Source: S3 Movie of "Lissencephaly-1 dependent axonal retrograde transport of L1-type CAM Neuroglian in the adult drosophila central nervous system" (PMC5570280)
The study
The authors use the Giant Fiber (GF) neurons of adult Drosophila to study axonal trafficking of Neuroglian (Nrg), the fly L1-type cell adhesion molecule, by live imaging of tagged Nrg, and test the role of regulators of the motor dynein, such as Lis1.

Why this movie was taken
It is the wild-type control for a matching movie with Lis1 knocked down in mature GFs. It shows a GF axon in the cervical connective of a dissected adult nervous system (GF-Split-Gal4,UAS-NrgeGFP/+). The driver turns on in the GF after its terminals have formed. Grey signal is eGFP on the C-terminus of Nrg, which labels the axonal plasma membrane and vesicles. Part of the axon was photobleached for 30 s so that vesicles show better; the first frame has no dark middle region, so it may precede bleaching (unsure). Single panel; soma to the left. The caption says one image every 2 s for 10 min, but the main text says one per second; no clock is printed. Scale bar 10 µm.

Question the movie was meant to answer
Do Nrg-eGFP vesicles move in a wild-type adult GF axon, and if so in which direction, how fast and how far?

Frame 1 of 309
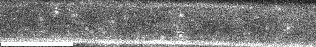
The Giant Fiber is the large command axon of the fly's escape circuit, carrying spikes from a brain soma through the cervical connective to thoracic targets. Here it is about 5 µm wide, and its membrane holds Neuroglian (Nrg), a transmembrane adhesion protein whose cytoplasmic tail can link to ankyrin and the spectrin cytoskeleton. Nrg-eGFP marks the axolemma strongly along one flank and more weakly along the other, while haze across the interior probably mixes out-of-focus membrane with unresolved vesicles. A few brighter puncta scattered between the flanks are candidate Nrg carriers, though some could be membrane clusters or noise.

Axonal microtubules in flies mostly point plus-end outward, so kinesins should carry newly made Nrg away from the soma, and dynein, assisted by Lis1, should return endocytosed Nrg toward it. Because the driver comes on after the terminals form, any traffic here would reflect maintenance of a mature axon rather than growth. This wild-type axon sets the baseline for Lis1 loss.

No darkened segment is evident, so the axon may not yet be bleached. One frame cannot tell whether a punctum is moving, paused or anchored; the test is whether the same spots shift along the axon, and which way.

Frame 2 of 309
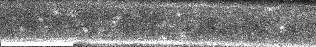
Some Nrg carriers in this mature axon now appear to be moving toward the soma while others stay in place. The bright punctum near the distal end of the field shifts about 0.8 µm somaward with little sideways movement, and a spot near the weaker flank probably shifts about 1.3 µm the same way. Several puncta nearer the soma barely move, so the whole axon has not slid.

At 2 s per frame, which fits 309 frames in about 10 min, these steps give roughly 0.4 and 0.65 µm/s; at 1 s they would be twice that. Either range fits motor-driven transport along microtubules, and the direction fits dynein, perhaps carrying endocytosed Nrg, though neither motor nor cargo origin is shown. The stationary spots could be paused or tethered vesicles, or membrane clusters.

Matching spots across one interval is tentative, so sustained somaward runs are the next test. I see no clear outward run yet.

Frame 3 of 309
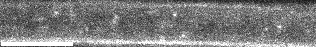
The distal Nrg carrier makes a second consecutive step toward the soma, which strengthens the case for directed transport over chance matching. It advances about 0.3 to 0.4 µm, roughly half its previous step, along nearly the same line. A mid-axon punctum nearer the weaker flank also moves about 0.6 µm somaward, while the brightest spots closer to the soma hold position to within about 0.2 µm, so drift of the whole axon cannot explain the shift.

At 2 s per frame these steps are about 0.15 to 0.3 µm/s. The distal carrier's slowing could reflect a brief pause, motors detaching and rebinding, or opposing kinesin on the same vesicle; centroid error on a dim spot also contributes. Dynein remains the likely driver but is untested here.

A small spot brightens somaward of the distal carrier. A weaker signal lay at the same place in both earlier frames, so it is more likely a parked vesicle, a membrane cluster or noise than a new arrival. I still see no convincing outward run.

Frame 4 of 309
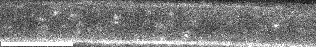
The distal Nrg carrier makes a third consecutive step toward the soma, so it now behaves like a vesicle on a directed run. It advances about 0.5 µm with little sideways movement, roughly 0.25 µm/s at 2 s per frame. Its steps of about 0.8, 0.3–0.4 and 0.5 µm suggest uneven progress, as expected if motors encounter obstacles or opposing pulls, although localization error contributes. The mid-axon carrier near the weaker flank probably also continues somaward by about 0.4 µm, but it dims, perhaps leaving focus.

A punctum close to the strongly labelled flank shifts about 0.4 µm away from the soma. Looking back, it has edged outward in every interval, about 0.8 µm in 6 s, so jitter alone is an unlikely explanation. This is the first candidate outward movement, possibly kinesin-driven, though slow and short. The bright spot nearest the soma stays put, arguing against whole-axon drift.

Farther along from that soma-side spot, an elongated punctum now resolves into two spots, which could be neighbouring vesicles separating or just noise. The small spot ahead of the distal carrier is no longer distinct; it may have left focus or been noise.

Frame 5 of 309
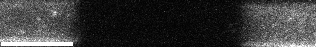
Photobleaching has silenced the eGFP on Nrg along about 23 µm of axon, confirming that frames 1–4 preceded the bleach. The axolemma and Nrg carriers there are presumably still present but dark. The dark segment's edges blur over only about 2–3 µm. Soluble GFP would probably have exchanged farther during a 30 s bleach, so most of the haze likely reflects membrane-bound Nrg, with ankyrin anchoring a possible further restraint.

The brightest punctum nearest the soma remains within about 0.1–0.2 µm of its earlier position. If this gap includes the 30 s bleach, it is probably a tethered vesicle or membrane cluster rather than a briefly paused carrier. The distal carrier cannot be identified with confidence. A dim spot on its line, about 0.3 µm farther somaward, could be the same vesicle after a pause; at about 0.25 µm/s it would instead have run into the bleached zone and lost its signal.

No convincing vesicle occupies the dark segment yet. Fluorescent carriers entering from the distal side would be travelling somaward, and those from the soma side outward.

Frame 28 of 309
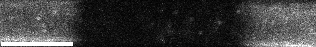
Nrg carriers from the unbleached distal axon are now moving into the bleached segment toward the soma, confirming directed retrograde transport in this mature axon. The clearest one follows the strongly labelled flank for about 8 µm between frames 17 and 28 with little sideways movement, averaging about 0.36 µm/s at 2 s per frame (twice that at 1 s). Several dimmer spots follow parallel somaward paths. One of them accelerates to about 0.7 µm/s, covering 7 µm between frames 19 and 24 to end about 3 µm short of the soma-side edge. Many carriers thus share a direction but not a speed. Dynein moving them along plus-end-out microtubules remains the likely mechanism, with endocytosed Nrg a plausible cargo.

At the soma side, two puncta stay in place for about 46 s, which favours tethering or membrane clusters. Nothing fluorescent can be followed inward from that side, so outward traffic is still unproven. The bleached axolemma barely refills and its edges stay put, showing that surface Nrg spreads little on this timescale, perhaps because of ankyrin anchoring.

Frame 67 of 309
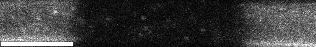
Nrg carriers keep travelling from the distal axon toward the soma, now over long runs that then slow. One near the weaker flank enters at the distal bleach edge and covers about 11.5 µm by frame 54, averaging 0.22 µm/s at 2 s per frame. It then advances only about 1.5 µm and appears to stall by frame 61. Another, probably matched, runs ahead of it. A third enters later near the strongly labelled flank and moves about 4.6 µm, also slowing after frame 54.

Nearly straight paths at different depths across the axon suggest separate microtubule tracks. The runs fit dynein-driven transport, with pauses perhaps from obstacles, motor detachment or kinesin opposition. Both clear carriers slowing together could be chance or a shared change in the axon.

The brightest soma-side punctum stays put for another 78 s, favouring anchoring. No convincing outward run emerges from that side, though dim carriers could be missed. Surface Nrg still barely refills the bleached axolemma.

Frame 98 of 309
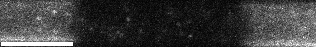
Two Nrg carriers in the bleached segment now behave very differently, suggesting local control of each vesicle's motors. The carrier that had stalled nearer the weaker flank, if matched correctly, creeps only about 2 µm somaward in 62 s (2 s per frame). It barely moves in some intervals and gains 0.8–0.9 µm in others. The one near the strongly labelled flank meanwhile runs about 4.3 µm between frames 67 and 77 (0.21 µm/s), then slows. This weakens my earlier idea that a shared change slowed both. Track obstacles or intermittent dynein engagement are likelier.

The second carrier then briefly reverses. It moves about 1 µm outward between frames 85 and 88, passing through intermediate positions on the same line, holds until frame 90, and sets off somaward again at about 0.35 µm/s. Its neighbour keeps moving somaward meanwhile, so the axon did not shift; opposing motors on one vesicle, probably kinesin against dynein, fit best. Another carrier probably enters from the distal side and covers about 8 µm by frame 98, near 0.4 µm/s.

Two soma-side puncta stay put, consistent with anchoring, and no sustained outward run emerges. The axolemma remains largely bleached.

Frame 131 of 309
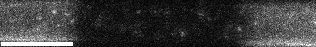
The stalled Nrg carrier resumes its run toward the soma, so its long stop was a pause rather than permanent anchoring. It creeps only about 0.5 µm between frames 98 and 109, then covers roughly 5.6 µm by frame 125, near 0.17 µm/s at 2 s per frame. It probably reaches the soma-side bleach edge by frame 131. The restart fits a vesicle that passed an obstacle or re-engaged its motors, probably dynein; Lis1 could influence such switching, but this is not tested here.

Traffic also runs the other way. A dim carrier near the weaker flank appears just inside the soma-side edge at frame 123 and moves outward along one line for about 6 µm by frame 129, probably 8 µm by frame 130, near 0.55 µm/s. It passes a somaward carrier on the way. This first clear outward run suggests kinesin, perhaps bringing new Nrg from the soma; Nrg vesicles of both directions are known in this axon (PMC6640005).

A carrier near the strongly labelled flank moves about 5.8 µm somaward between frames 115 and 131 at a fairly steady 0.18 µm/s. Another, paused just outside the distal edge until about frame 125, now enters. Neighbouring carriers pausing and running independently favour control at each vesicle or track.

The brightest soma-side punctum still holds position, and the axolemma stays largely bleached.

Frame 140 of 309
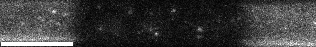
Nrg carriers now stream toward the soma together, with at least five in the bleached segment, but each changes speed on its own. The one that had just appeared at the distal edge runs about 3.5 µm by frame 135 (0.44 µm/s at 2 s per frame), then slows to about 0.13 µm/s after frame 137. A carrier nearer the weaker flank does the reverse, creeping until frame 137 and then moving at nearly 0.4 µm/s. The carrier near the strongly labelled flank keeps about 0.2 µm/s. These opposite changes further support control at each vesicle or its track, such as intermittent dynein engagement or local obstacles.

From frame 135, the distal carrier has a dimmer companion about 1 µm beside it. They advance and slow together, which could mean linked vesicles, one larger organelle, or neighbouring tracks sharing an obstacle.

The brightest soma-side punctum stays put. I see no convincing outward run, and surface Nrg still shows no clear refilling.

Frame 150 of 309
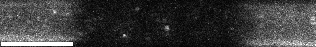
The distal Nrg carrier and its companion turn out to be separate vesicles. The companion leaves after frame 140, leads by about 3 µm at frame 145, and covers about 7 µm somaward by frame 150 (0.35 µm/s at 2 s per frame). This rules against my earlier suggestion of a stable link or one larger organelle. The brighter carrier hardly moves until frame 142, then resumes at about 0.28 µm/s, while a dim newcomer approaches from the distal side and travels abreast of it from about frame 145.

The trailing bright carrier nearer the weaker flank creeps only 0.7 µm by frame 145, then runs 4.4 µm in 10 s. The one near the strongly labelled flank averages 0.22 µm/s. Such independent stops and starts fit fluctuating engagement of each vesicle's motors, probably dynein, or local obstacles.

The brightest soma-side punctum remains fixed, and I see neither convincing outward runs nor clear refilling of surface Nrg.

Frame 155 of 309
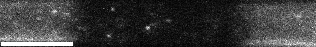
Nrg carriers keep running toward the soma, each at its own pace. The brightest mid-axon vesicle holds about 0.27 µm/s (2 s per frame), while the dim one that had travelled abreast of it stops and is left about 3 µm behind. That stalled spot shifts at most 0.4 µm outward, too little to call a kinesin-driven reversal.

Near the strongly labelled flank, one carrier creeps 0.6 µm by frame 153, then covers 1.6 µm in 4 s. A dimmer follower closes on it at about 0.4 µm/s, then fades from view. Near the weaker flank, another carrier also accelerates, to about 0.5 µm/s. The mid-axon vesicle does not speed up with them, so a change in the whole axon is unlikely; intermittent dynein engagement or local obstacles still fit best.

At least one carrier in the unbleached distal axon advances about 2 µm somaward, maintaining supply. The soma-side punctum stays fixed, and surface Nrg shows no clear refilling.

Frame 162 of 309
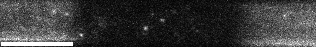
The brightest mid-axon Nrg carrier now stalls while its neighbours continue toward the soma, so even a vesicle on a steady run can stop midway. It drops from about 0.27 to 0.05 µm/s (2 s per frame) and holds from about frame 160. The dim vesicle I had called stopped in fact creeps about 0.9 µm somaward, narrowing the gap to about 2.3 µm. Between these two sits a still dimmer punctum, parked since about frame 139, so some vesicles inside the bleached segment also stay put for tens of seconds.

The carrier near the strongly labelled flank covers 3.8 µm and reaches the soma-side bleach edge. It nearly pauses, then moves at 0.4–0.5 µm/s between frames 159 and 161, and slows again. These bursts, beside a stalled neighbour, fit changing numbers of engaged motors, probably dynein, or local track obstacles. The carrier near the weaker flank advances 1.7 µm by frame 157, then vanishes well short of the edge, probably leaving focus.

The soma-side puncta stay put, with only frame-to-frame flicker in brightness. No sustained outward run or clear refilling of surface Nrg appears.

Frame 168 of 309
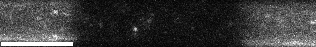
The mid-axon Nrg carrier resumes its run toward the soma, so the stall at frame 162 was another short pause. It advances about 0.5 µm by frame 165, then 0.9 µm in the next 6 s (0.09, then 0.16 µm/s at 2 s per frame). The dim vesicle behind it also speeds up, covering about 1.8 µm after frame 163 and narrowing the gap to roughly 1.9 µm. On the way it passes the parked punctum without stopping, so whatever holds that punctum does not block this neighbour. Their near-simultaneous restart could be chance or a locally shared obstacle; motor re-engagement, probably by dynein, is equally compatible.

The carrier along the strongly labelled flank crosses the soma-side bleach edge and continues inward, covering about 3.6 µm and reaching roughly 0.36 µm/s after frame 164. The bleached zone therefore does not bound its run. In the distal axon, another carrier probably moves 2.4 µm somaward, sustaining supply. A bright punctum at the distal end of the field, seen there on and off since about frame 141, flickers in place, so it is paused or anchored rather than arriving.

The brightest soma-side punctum only wobbles in place. I see no sustained outward run or clear refilling of surface Nrg.

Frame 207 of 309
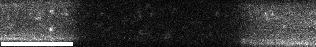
The brightest Nrg carrier completes its crossing of the bleached segment and continues into the unbleached axon on the soma side. It covers about 11.7 µm in 78 s (0.15 µm/s at 2 s per frame), but unevenly: about 0.09 µm/s before frame 181, 0.2 µm/s until frame 194, 0.07 µm/s to frame 201, then 0.18 µm/s. The dim follower covers 3.3 µm between frames 175 and 181, draws level, overtakes by about 2 µm, then stops beside a fixed soma-side punctum from frame 205. That weakens the idea of a shared obstacle and favours separate tracks or independent motor engagement, probably of dynein.

From the distal side, another carrier enters by frame 187, and dim spots continue somaward, though their identities are uncertain. One dim vesicle mid-segment stops near frame 203 and probably backs outward by 1.5 µm or more. Close to it, the parked punctum still has not moved after more than 2 min, nor has the bright one at the distal field edge.

The brightest soma-side punctum shifts about 0.3 µm somaward, while its neighbour and the bleach edge shift about 0.1 µm the same way, so slight movement of the axon explains part of this and anchoring remains likely. No sustained outward run or clear refilling of surface Nrg appears.

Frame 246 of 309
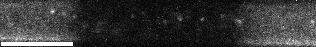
Nrg carriers converge on the bleached segment in a new wave toward the soma, about six by frame 246, so distal supply continues after the sparser traffic at frame 207. The clearest is followed from the unbleached distal axon to the bleach edge, covering about 8 µm between frames 220 and 246 (0.155 µm/s at 2 s per frame). It nearly stalls between frames 229 and 236 (0.05 µm/s), then runs near 0.3 µm/s to frame 242. Another on a neighbouring line probably reaches 0.3 µm/s between frames 227 and 239, supporting independent motor engagement, probably of dynein, over a shared rate. Identities blur where carriers crowd together mid-segment.

The mid-segment punctum parked since about frame 139 finally leaves its place after frame 234 and creeps about 1 µm somaward. A stop of some 190 s was therefore a pause, not permanent anchoring. The bright carrier that crossed earlier speeds up and runs off the somaward end of the field at frame 223. The dim vesicle that had stopped beside a fixed soma-side punctum is gone by about frame 224; it moved on or left focus, and the fixed punctum remains faintly visible.

The brightest soma-side punctum stays put. I see no sustained outward run or clear refilling of surface Nrg.

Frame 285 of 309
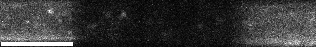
The wave of Nrg carriers crosses the bleached segment toward the soma and thins out behind, so distal supply appears to arrive unevenly. The carrier that was at the distal bleach edge is probably followed for about 16 µm in 78 s (0.2 µm/s at 2 s per frame). It runs at about 0.2 µm/s, stands still between frames 262 and 267, then speeds up, reaching perhaps 0.4 µm/s by frame 285 if matched correctly. A dimmer spot just ahead advances with it for about 3 µm before frame 279; earlier pairs separated, so this need not mean a physical link.

The next carrier ahead probably covers 13 µm by frame 279, and does 0.3 µm/s while the follower is slow. This again favours independent motor engagement, probably of dynein.

Two carriers briefly reverse. A dim one near the distal edge backs outward by about 1.4 µm between frames 246 and 248, until it merges with the bright oncoming one. Another, in the unbleached distal axon, backs up by about 1.1 µm between frames 277 and 280, then heads somaward again. Such short reversals fit opposing motors on one vesicle, probably kinesin against dynein.

The distal punctum near the field edge and the brightest soma-side punctum both stay put. I see no sustained outward run or clear refilling of surface Nrg.

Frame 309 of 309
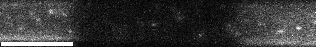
Nrg carriers keep streaming toward the soma to the end of the movie, each with its own timing. The carrier already near the soma-side bleach edge slows from about 0.36 µm/s to a near standstill at frames 292–296, then moves on. Meanwhile another accelerates from 0.38 to about 0.54 µm/s, covering 14 µm between frames 293 and 309 and reaching that edge. The bright carrier that had reversed in the distal axon enters the bleached segment at frame 289, runs 10.7 µm at 0.33 µm/s, then nearly stops after frame 305. A probable companion falls behind it. Two more advance about 1.6–2 µm in the distal axon, so supply continues.

Overall, this mature axon shows frequent, long, mostly 0.1–0.5 µm/s somaward runs, occasionally near 0.7 µm/s, broken by pauses and a few reversals of 1–2 µm (twice those speeds at 1 s per frame). Dynein probably drives them, with motor engagement or obstacles setting each pace; a Lis1 requirement is untested here. I found one clear outward run, of 6–8 µm near frame 126, and dim or fast outward carriers could be missed. The brightest soma-side punctum stays put, and the bleached axolemma still barely refills, so surface Nrg exchanges slowly.

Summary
The mature Giant Fiber keeps most labelled Nrg in a slowly exchanging axolemma while vesicles carry a smaller, mobile pool, mostly toward the soma. At 2 s per frame, the movie shows the intact axon for about 6 s, then (from frame 5) a 23 µm bleached segment. By about 55 s (frame 28), fluorescent carriers have entered from the distal side. They keep coming, crowding at about 280 s (frame 140, roughly nine visible spots), thinning by about 410 s (frame 207, roughly five), and recovering at about 490 s (frame 246). Each runs nearly parallel to the axon, pauses and restarts on its own schedule, and a few briefly reverse. The brightest, matched from the distal edge at about 260 s (frame 131), passes the soma-side edge by about 410 s and runs off the somaward end of the field at about 445 s (frame 223). One dim carrier runs outward at about 245–260 s (frames 123–130). Known microtubule polarity in fly axons (PMC4739764) makes dynein the likely somaward motor, with endocytosed Nrg a plausible cargo; neither is shown. The bleached axolemma barely recovers in 10 min.

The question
Yes, Nrg-eGFP vesicles move, overwhelmingly toward the soma (frames 17–28, 140–168, 293–309). Runs are mostly 0.1–0.5 µm/s including brief slowing, with a fast one near 0.7 µm/s (frames 19–24) and stops from seconds to about 190 s (a punctum parked from frame 139 to 234). Tracked stretches commonly cover 8–16 µm; the brightest vesicle covers at least 30 µm with pauses (frames 131–223). Outward movement is rare here: one run of 6–8 µm at about 0.55 µm/s, and reversals of 1–2 µm (frames 85–88, 246–248, 277–280).

The movie answers direction clearly for visible vesicles, but speed only partly: 309 frames in 10 min fits 2 s per frame, and at one frame per second every speed doubles. Fast outward vesicles could escape it. In the companion wild-type Nrg-eGFP movie taken at 4 frames per second, outward vesicles move near 2 µm/s, which would be 4 µm jumps here. In the matching Lis1 knockdown movie more puncta hold position and fewer cross the bleached segment, but one axon of each cannot establish what Lis1 does.

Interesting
1. *Surface Nrg hardly spreads.* The bleach edges stay within about half a micrometre for 10 min and the flanks stay dark, although faint signal between them about doubles in the first 3 min as carriers arrive, then levels off. This could mean ankyrin–spectrin anchoring. I am confident of slow recovery, not its cause. Bleaching Nrg lacking its ankyrin-binding site, with a freely diffusing membrane protein as control, would test it.

2. *Neighbouring carriers stop, start and reverse independently.* One slows while another speeds up (frames 135–140, 285–309), a dim follower overtakes the brightest carrier (frames 181–203), and a third passes a parked punctum, suggesting motor engagement or obstacles local to each vesicle. Slow somaward Nrg vesicles that often change speed were also reported in this neuron (PMC6640005). Faster imaging with labelled microtubules and mitochondria, then Lis1 or dynein reduction, could separate these causes.

3. *Outward supply is barely visible.* Late-expressed Nrg must have come from the soma, yet only one outward run stands out. Fast, continuous outward Nrg vesicles are known in these axons (PMC6640005), so sparse sampling and dim cargo probably hide many; supply may also be lower at this age. My confidence in the ratio of directions is low. Pulsed expression or soma-side photoconversion, with faster and more sensitive imaging at different ages, would test this.

